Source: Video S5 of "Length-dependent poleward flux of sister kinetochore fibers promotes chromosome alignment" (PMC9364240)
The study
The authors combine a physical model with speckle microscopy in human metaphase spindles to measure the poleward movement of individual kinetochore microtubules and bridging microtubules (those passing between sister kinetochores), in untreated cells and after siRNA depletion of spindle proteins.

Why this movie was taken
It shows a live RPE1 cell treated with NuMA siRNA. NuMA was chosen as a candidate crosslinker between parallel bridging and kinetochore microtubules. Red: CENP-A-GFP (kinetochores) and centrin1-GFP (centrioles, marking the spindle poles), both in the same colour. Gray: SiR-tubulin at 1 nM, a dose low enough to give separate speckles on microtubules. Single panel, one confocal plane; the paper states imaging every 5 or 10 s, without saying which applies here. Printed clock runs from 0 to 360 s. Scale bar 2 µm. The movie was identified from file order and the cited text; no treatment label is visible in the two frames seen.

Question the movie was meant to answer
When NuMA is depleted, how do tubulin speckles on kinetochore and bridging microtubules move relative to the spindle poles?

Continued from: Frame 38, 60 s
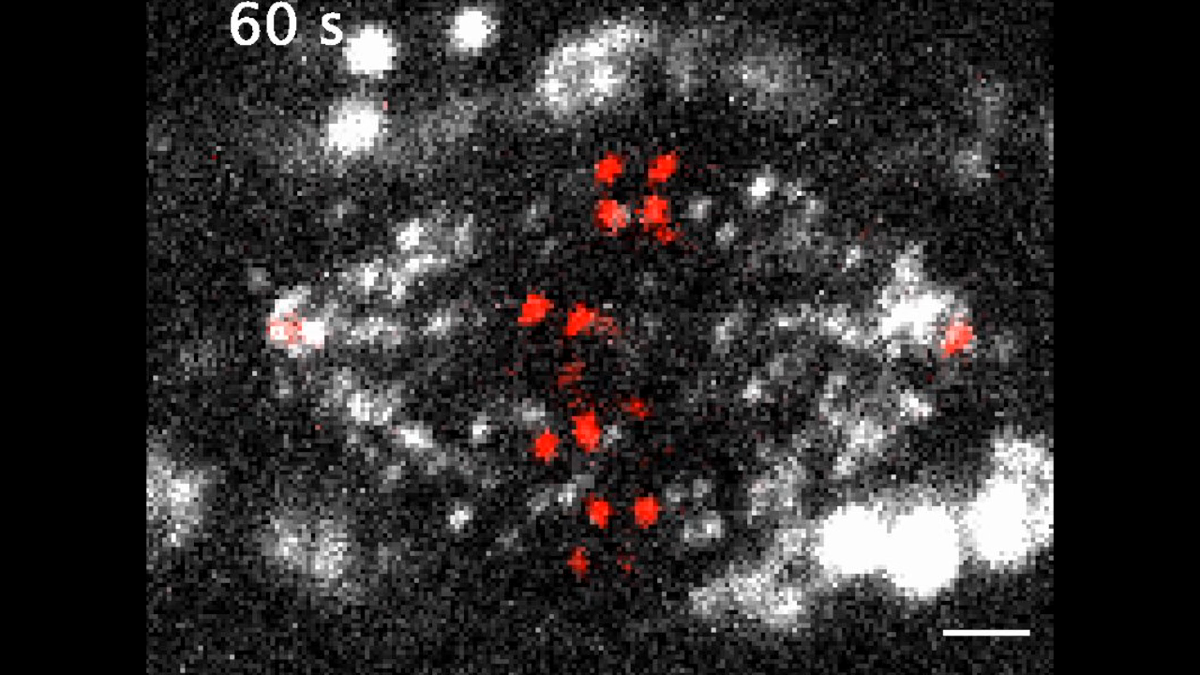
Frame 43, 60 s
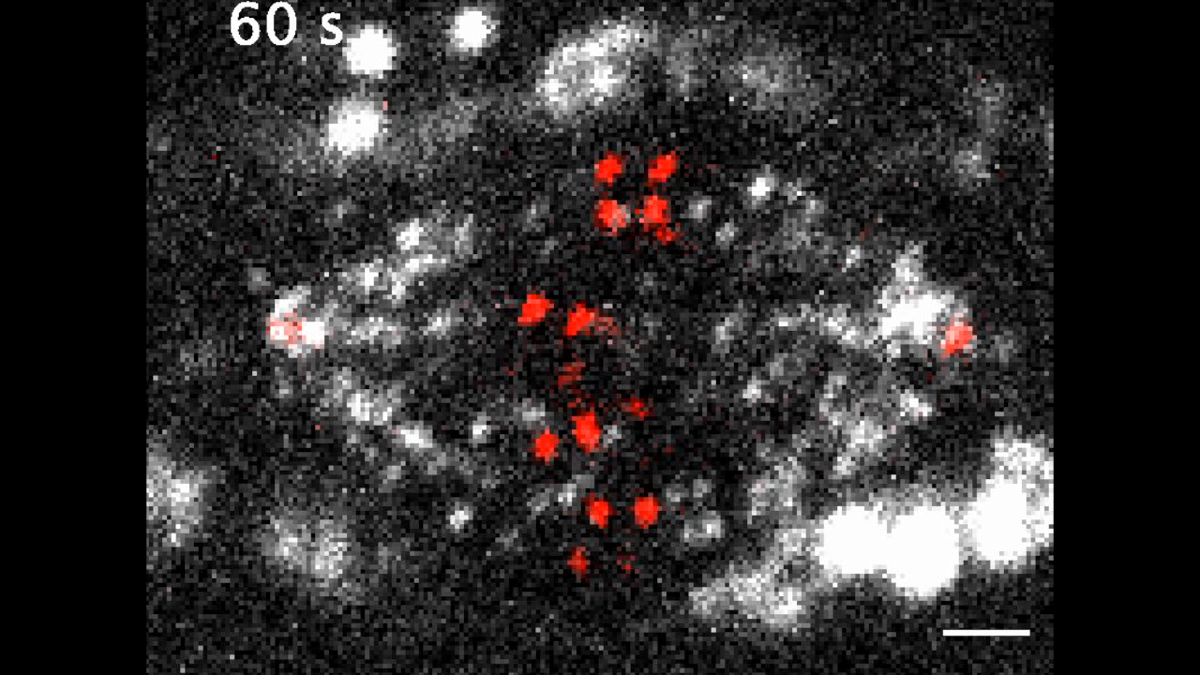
The spindle has not advanced: the clock still reads 60 s, and the kinetochores, both poles and every tubulin speckle keep the same positions and noise. This is one recorded moment held on display, so it cannot show whether the mid-plate chromosomes are starting to re-centre, and it adds no flux measurement.

The held moment does offer both microtubule classes a possible marker at a single chromosome. In a likely pair near one plate end, with sisters about 1 µm apart, a tubulin speckle overlaps the inner face of the sister nearer the fainter pole, making it a bridging candidate. Another lies about 1 µm outside the other sister, where either a kinetochore fiber or a bridging microtubule could carry it. Because bridging microtubules overlap antiparallel, the inner speckle could move toward either pole; passing its kinetochore poleward would strengthen the bridging assignment.

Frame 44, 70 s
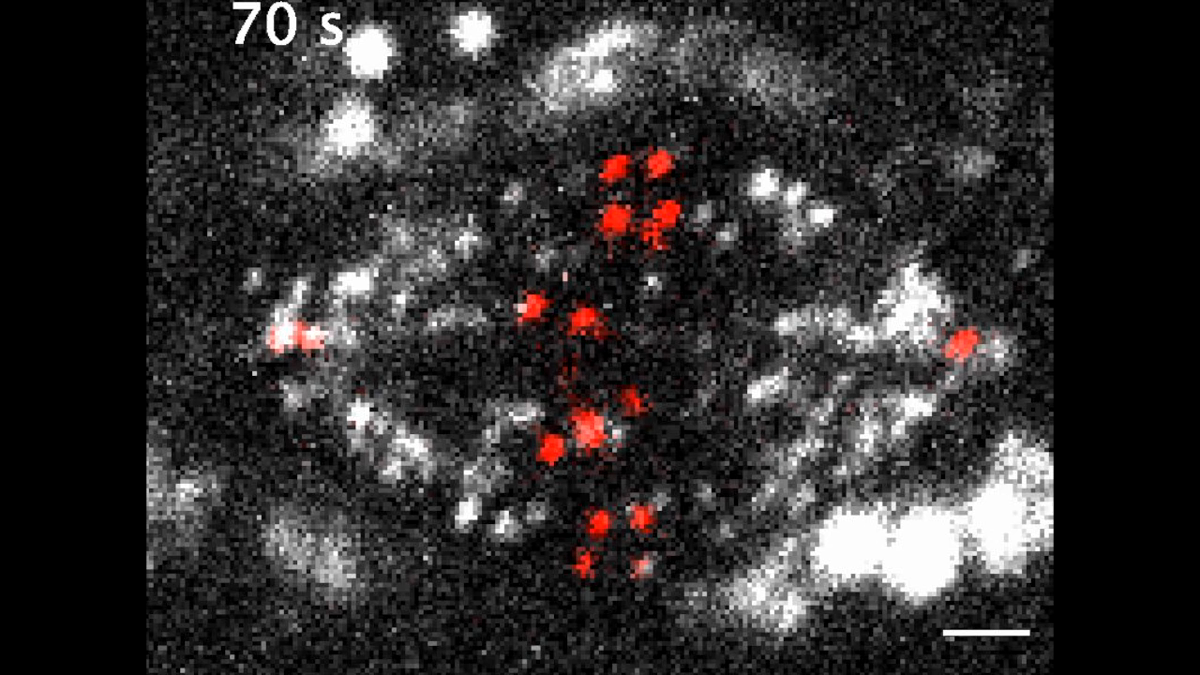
The mid-plate chromosomes still do not re-centre: both likely pairs remain about 1.4 to 1.6 µm toward the fainter pole. Spacing between sisters changes independently. The upper mid-plate pair widens from about 1.05 to 1.2 µm and a plate-end pair from about 1.0 to 1.2 µm, while the outermost pair beside it narrows by a similar amount, as expected for breathing or sister tilt.

In that widening plate-end pair, the inner bridging candidate is no longer visible, so its path cannot be tested. The speckle outside the other sister moves only about 0.1 µm poleward while its kinetochore follows by 0.3 µm. If it marks the kinetochore fiber, the fiber probably shortened at its plus end.

The lower mid-plate candidate keeps nearly the same gap from its kinetochore, giving no further sign of plus-end growth. At the formerly widest pair, no speckle continues convincingly at 2 µm/min, weakening that earlier flux estimate. Tubulin now overlaps several kinetochores, including the pole-facing side of the upper mid-plate leading sister, offering a new kinetochore-fiber candidate.

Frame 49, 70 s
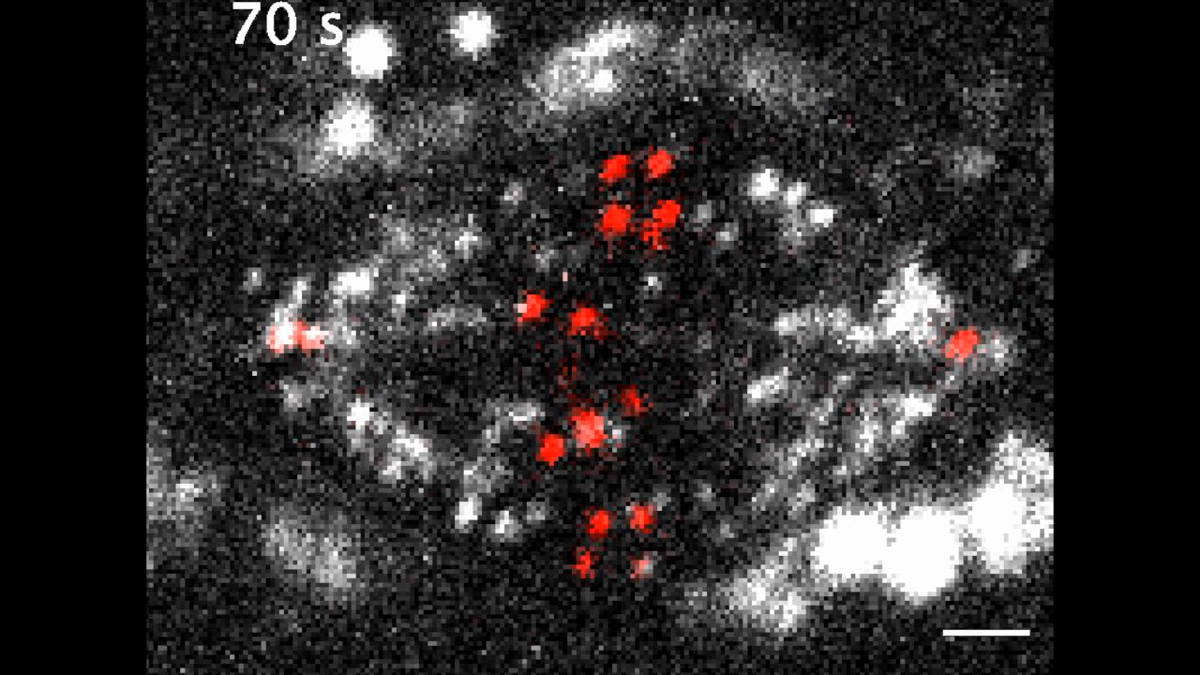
The spindle has not advanced: the clock still reads 70 s, and the kinetochores, both poles and every tubulin speckle keep the same positions and noise. This is one recorded moment held on display, so it adds no flux measurement and does not mean the mid-plate chromosomes have stopped.

The held moment does show a weakness in the lower mid-plate assignment. The kinetochore beside the fiber candidate has a possible partner on each side: one about 1.0 µm away toward the fainter pole and a dimmer one about 1.25 µm away toward the brighter pole. If the dimmer spot is its true sister, the speckle lies near the inter-sister region and could mark a bridging microtubule instead, so the earlier separation is weaker evidence for kinetochore-fiber growth. Kinetochores that stretch apart and move together over the next steps would be the more likely sisters.

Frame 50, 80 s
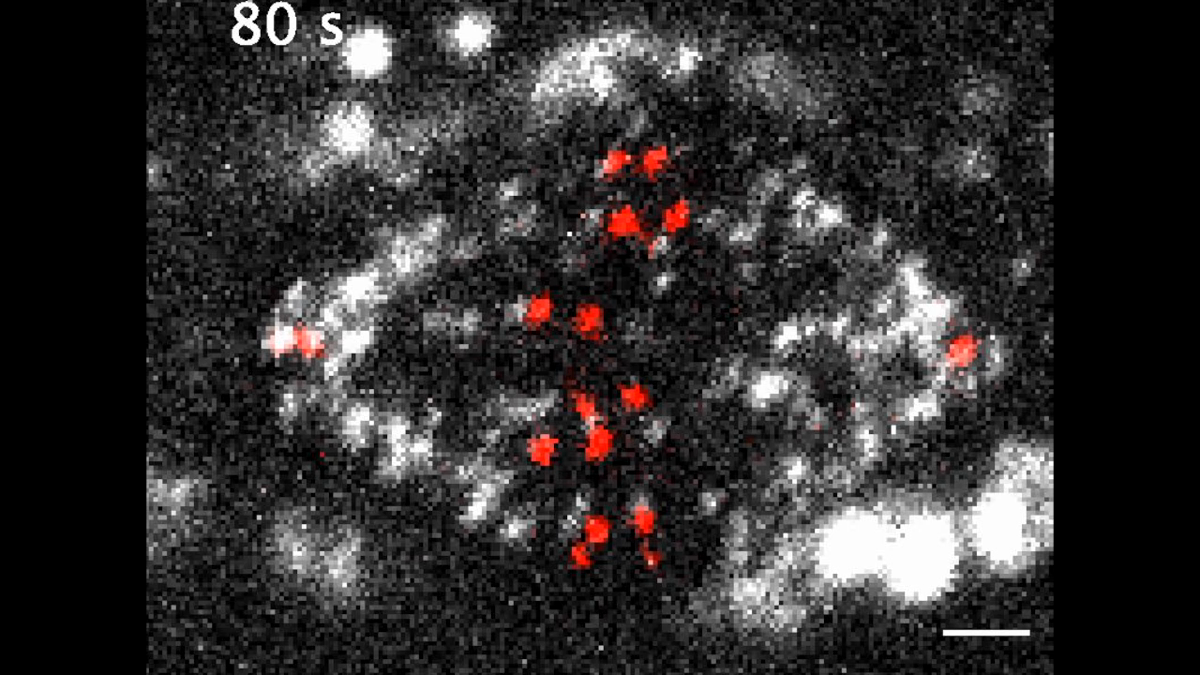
The lower mid-plate kinetochores now sort into two likely pairs, about 1.1 and 1.3 µm apart. The enlarged CENP-A spot at 70 s was probably two overlapping kinetochores, so the two possible partners noted then likely belong to different chromosomes. In the lower pair, spacing grows from about 0.95 to 1.3 µm as the sisters move apart, consistent with renewed tension, though the merged spot makes the earlier value uncertain. The upper mid-plate pair shifts only about 0.1 µm toward the equator, so clear re-centring is still absent.

The speckle beside that pair's leading sister may move about 0.1 µm poleward while its kinetochore moves about 0.1 µm the opposite way. If it marks the kinetochore fiber, the fiber is growing at its plus end with flux below 1 µm/min, although each step is near the positional uncertainty. The lower candidate's nearest match lies about 0.85 µm away, too far for typical flux, so it was probably replaced.

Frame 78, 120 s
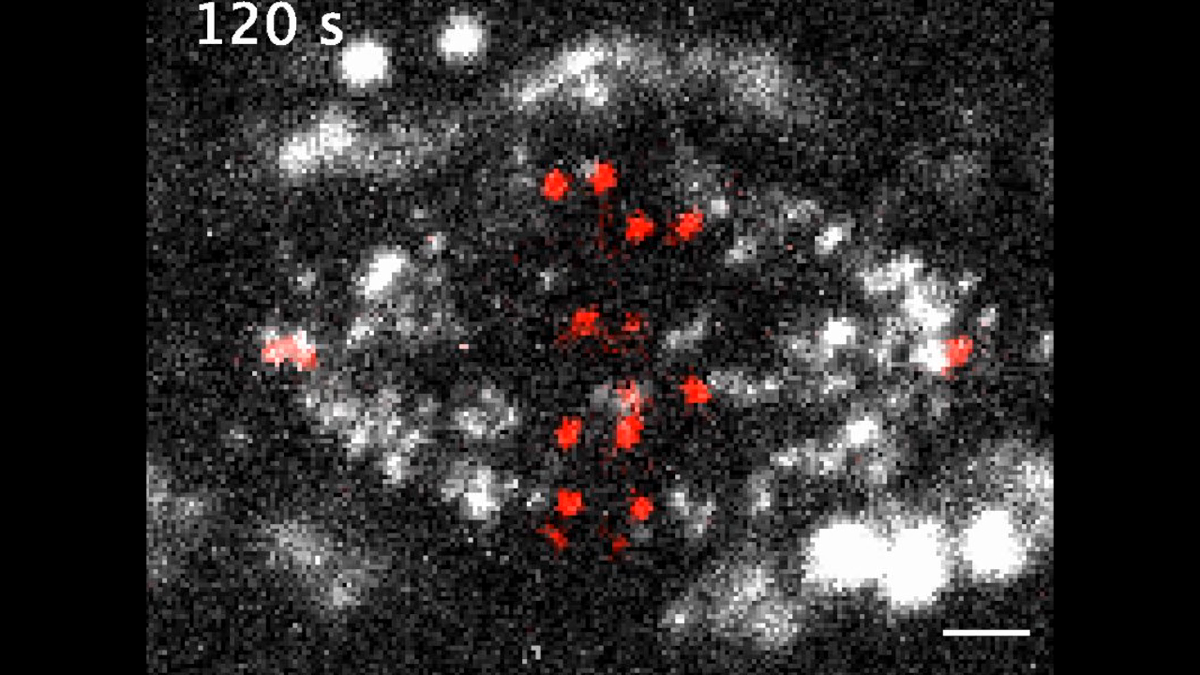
The mid-plate chromosomes now re-centre. The upper pair moves steadily at about 1.5 to 2 µm/min, then slows, and its offset falls from about 1.5 to 0.4 µm. The poles stay 15.1 to 15.5 µm apart, so spindle drift does not explain this.

The lower part of the plate also stretches together. The lower mid-plate pair reaches about 1.8 µm by 100 s, because the sister nearer the equator moves back before its partner, and the two lower plate-end pairs widen from about 1.1 and 1.7 µm to 1.8–1.9 µm at 90 to 110 s. All three then begin to narrow, so this is a shared, reversible rise in tension. In the lower mid-plate pair, one kinetochore fiber probably shortens before its sister fiber lengthens.

Centring is not uniform: the pair between the two mid-plate ones passes the midpoint, to about 0.9 µm toward the brighter pole, while the outermost pair at the other plate end moves about 1.2 µm toward the fainter pole. This fits oscillation after NuMA siRNA better than net alignment.

A bright tubulin cluster at the spindle edge near the fainter pole persists from 90 s but advances only about 0.15 µm, well below 1 µm/min; its microtubule class is unknown.

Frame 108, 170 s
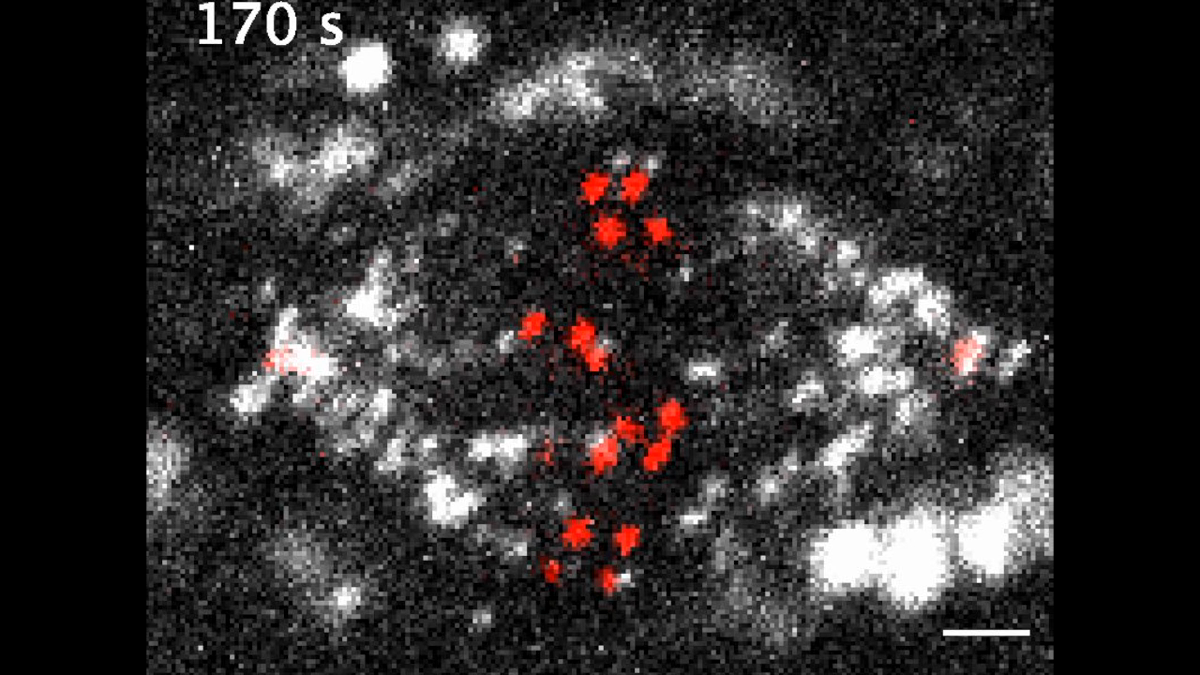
The upper mid-plate chromosome reverses: its pair moves back toward the fainter pole at about 1.4 µm/min, raising its offset from about 0.4 to 1.5 µm. The re-centring at 120 s was therefore one phase of an oscillation, with its kinetochore fibers switching between growth and shortening. Other pairs approach the midpoint: the two plate-end pairs converge by 0.7 to 0.8 µm from opposite sides, and the lower mid-plate pair reaches it by about 160 s. Spread therefore persists mainly through the upper pair.

The pair between the mid-plate ones narrows from about 1.55 to 1.05 µm as its leading sister retreats and its partner barely moves, so tension probably falls.

From 150 s, an isolated speckle near that retreating sister may advance about 0.4 µm toward the brighter pole, roughly 1.2 µm/min. If it marks that kinetochore's fiber, the fiber is growing at its plus end, but it lies to one side and a bridging or other microtubule could carry it.

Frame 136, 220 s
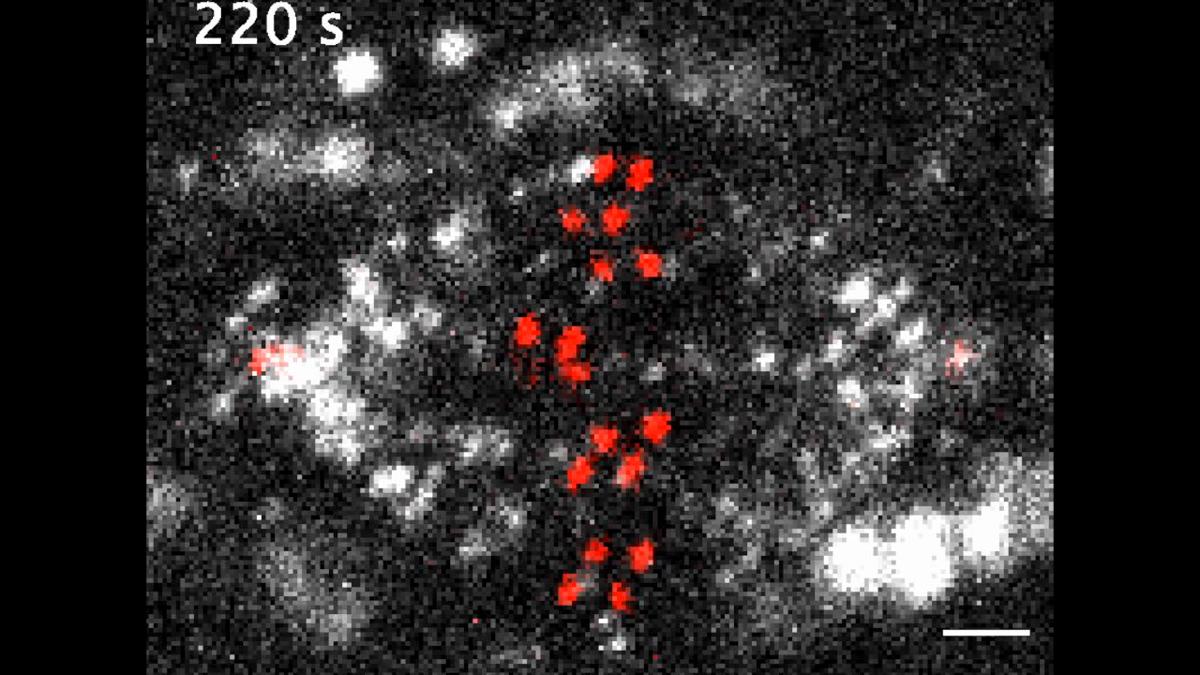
The upper mid-plate chromosome completes its excursion and turns back. It drifts from about 1.4 to 1.95 µm toward the fainter pole by 200 s, then returns to about 1.4 µm by 220 s. Its leading sister reverses first while its partner stalls, narrowing the pair from about 1.2 to 0.8 µm at 210 s before both move equatorward. The leading kinetochore fiber probably switched to growth before its sister fiber switched to shortening, so this turn began as tension fell.

The lower mid-plate pair does the opposite. Its sister facing the fainter pole moves about 0.7 µm toward that pole while its partner holds, stretching the pair from about 1.3 to 1.95 µm at 210 s; the partner then follows by about 0.5 µm in 10 s and spacing falls to 1.2 µm. Both lower plate-end pairs move about 0.6 µm nearer the midpoint, nearly in step. Centring thus remains possible after NuMA siRNA.

The isolated speckle that had advanced by 170 s, if it is still the same one, now stays within about 0.1 µm of one site for 50 s, so its earlier pace was not sustained. Between the lower pair and the fainter pole, another likely persistent speckle also makes almost no progress from 180 to 210 s, while the nearest kinetochore approaches it. If it marks that fiber, plus-end shortening would explain the closing gap, but its class remains unknown.

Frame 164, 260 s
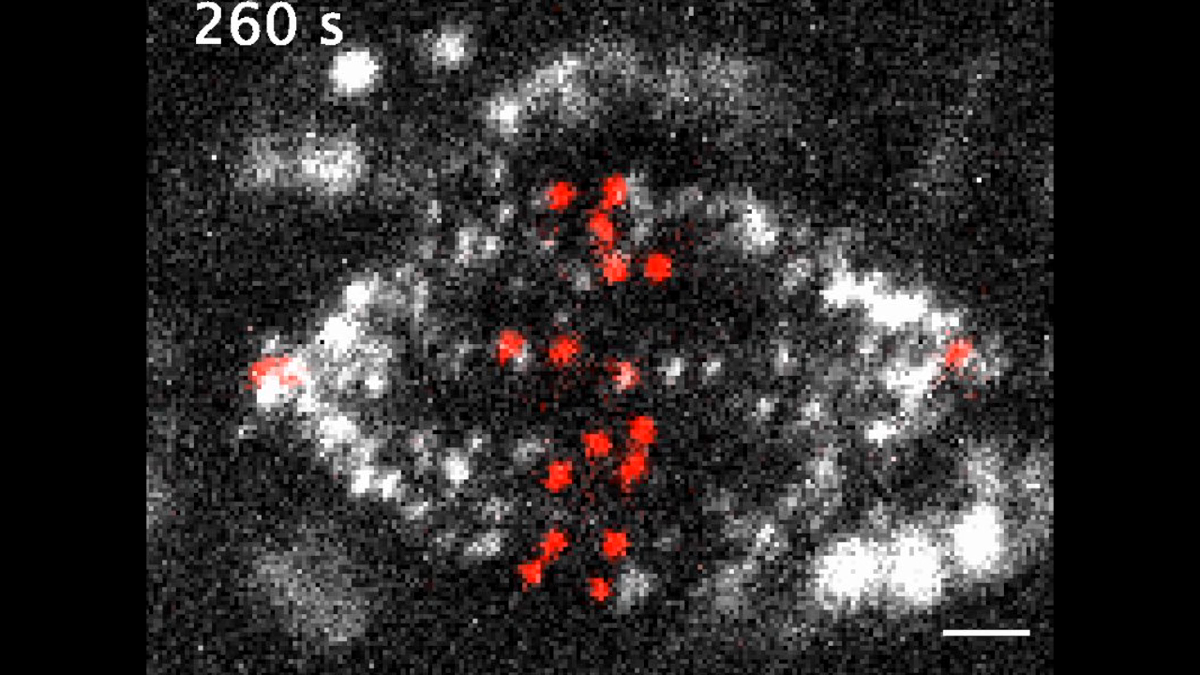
The plate loses centring again, so the alignment at 220 s was temporary. The outer pair at one plate end and both pairs at the other shift 0.65 to 0.8 µm toward the fainter pole, although the poles hold their spacing. Their leading sisters move ahead, widening the pairs from about 0.8–1.2 to 1.2–1.6 µm, so leading kinetochore fibers probably shorten first and raise tension. The lower mid-plate pair breathes most: it relaxes to about 0.9 µm at 230 to 240 s, then stretches to 1.7 µm by 260 s.

The upper mid-plate chromosome's return also fails: after reaching about 1.3 µm off-centre, it stretches at 240 s and retreats to 1.75 µm. A neighbouring kinetochore, if correctly followed through dimming, moves about 1.1 µm the opposite way, so forces remain chromosome-specific.

At 220 s a bright speckle lay just outside the plate-end leading sister; by 230 s that kinetochore has moved about 0.4 to 0.5 µm and overlaps it, while the speckle advances only about 0.15 µm. If it marks the kinetochore fiber, plus-end shortening outpaced flux.

Tubulin converges on both centrin1 signals, so severe pole splaying is not evident, although depletion is unverified.

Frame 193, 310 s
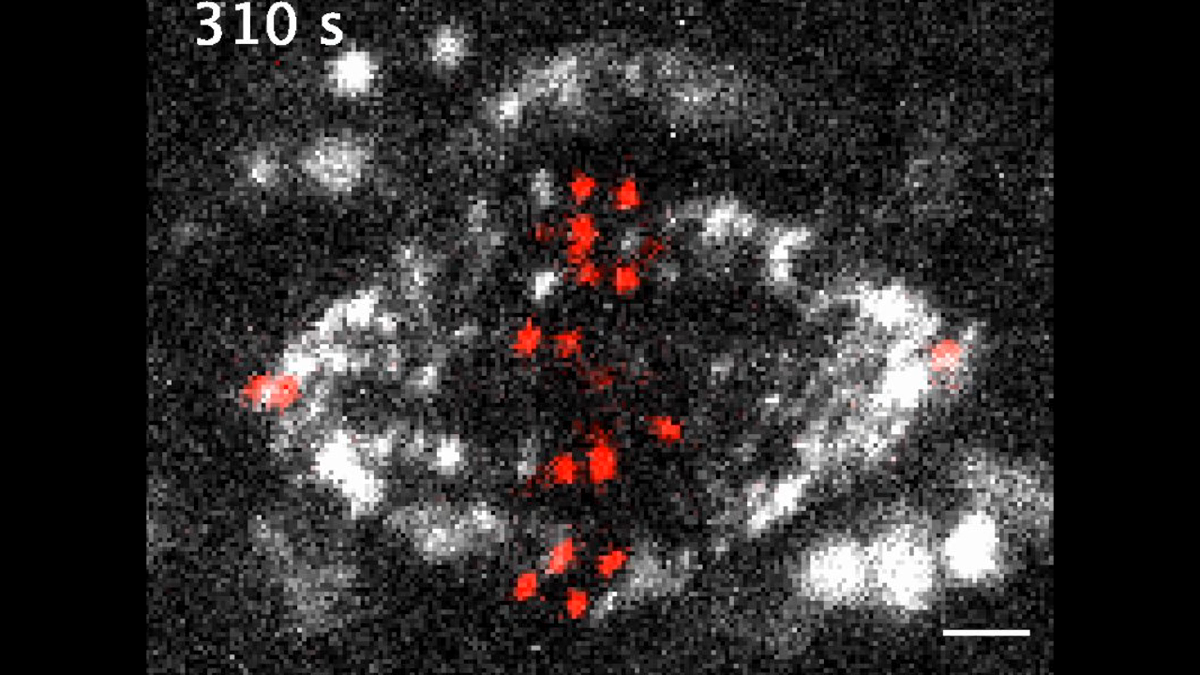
The chromosomes oscillate back toward better centring. The outermost pair at one plate end and its inner neighbour approach the midpoint from opposite sides, cutting offsets of about 0.6 µm to 0.1 µm or less, while the outermost pair at the other end remains about 1.3 µm off-centre. The upper mid-plate pair turns again, its leading sister retreating from 270 s before its partner follows by 310 s. Spacing falls from about 1.2 to 0.95 µm, so this reversal repeats the low-tension order seen at 220 s: the leading kinetochore fiber probably grows before its sister shortens.

The lower mid-plate pair stays stretched at about 1.8 µm until 280 s, then relaxes to 0.9 µm by 310 s, mainly as the sister facing the brighter pole moves in. A neighbouring kinetochore that overlapped this sister moves the other way, supporting different chromosomes.

Just poleward of the partner sister, a speckle persists from 270 to 310 s and advances only about 0.2 µm toward the fainter pole, while the gap widens by about 0.3 µm. On that kinetochore's fiber it would indicate flux well below 2 µm/min, but replacement by new speckles at the same site remains possible.

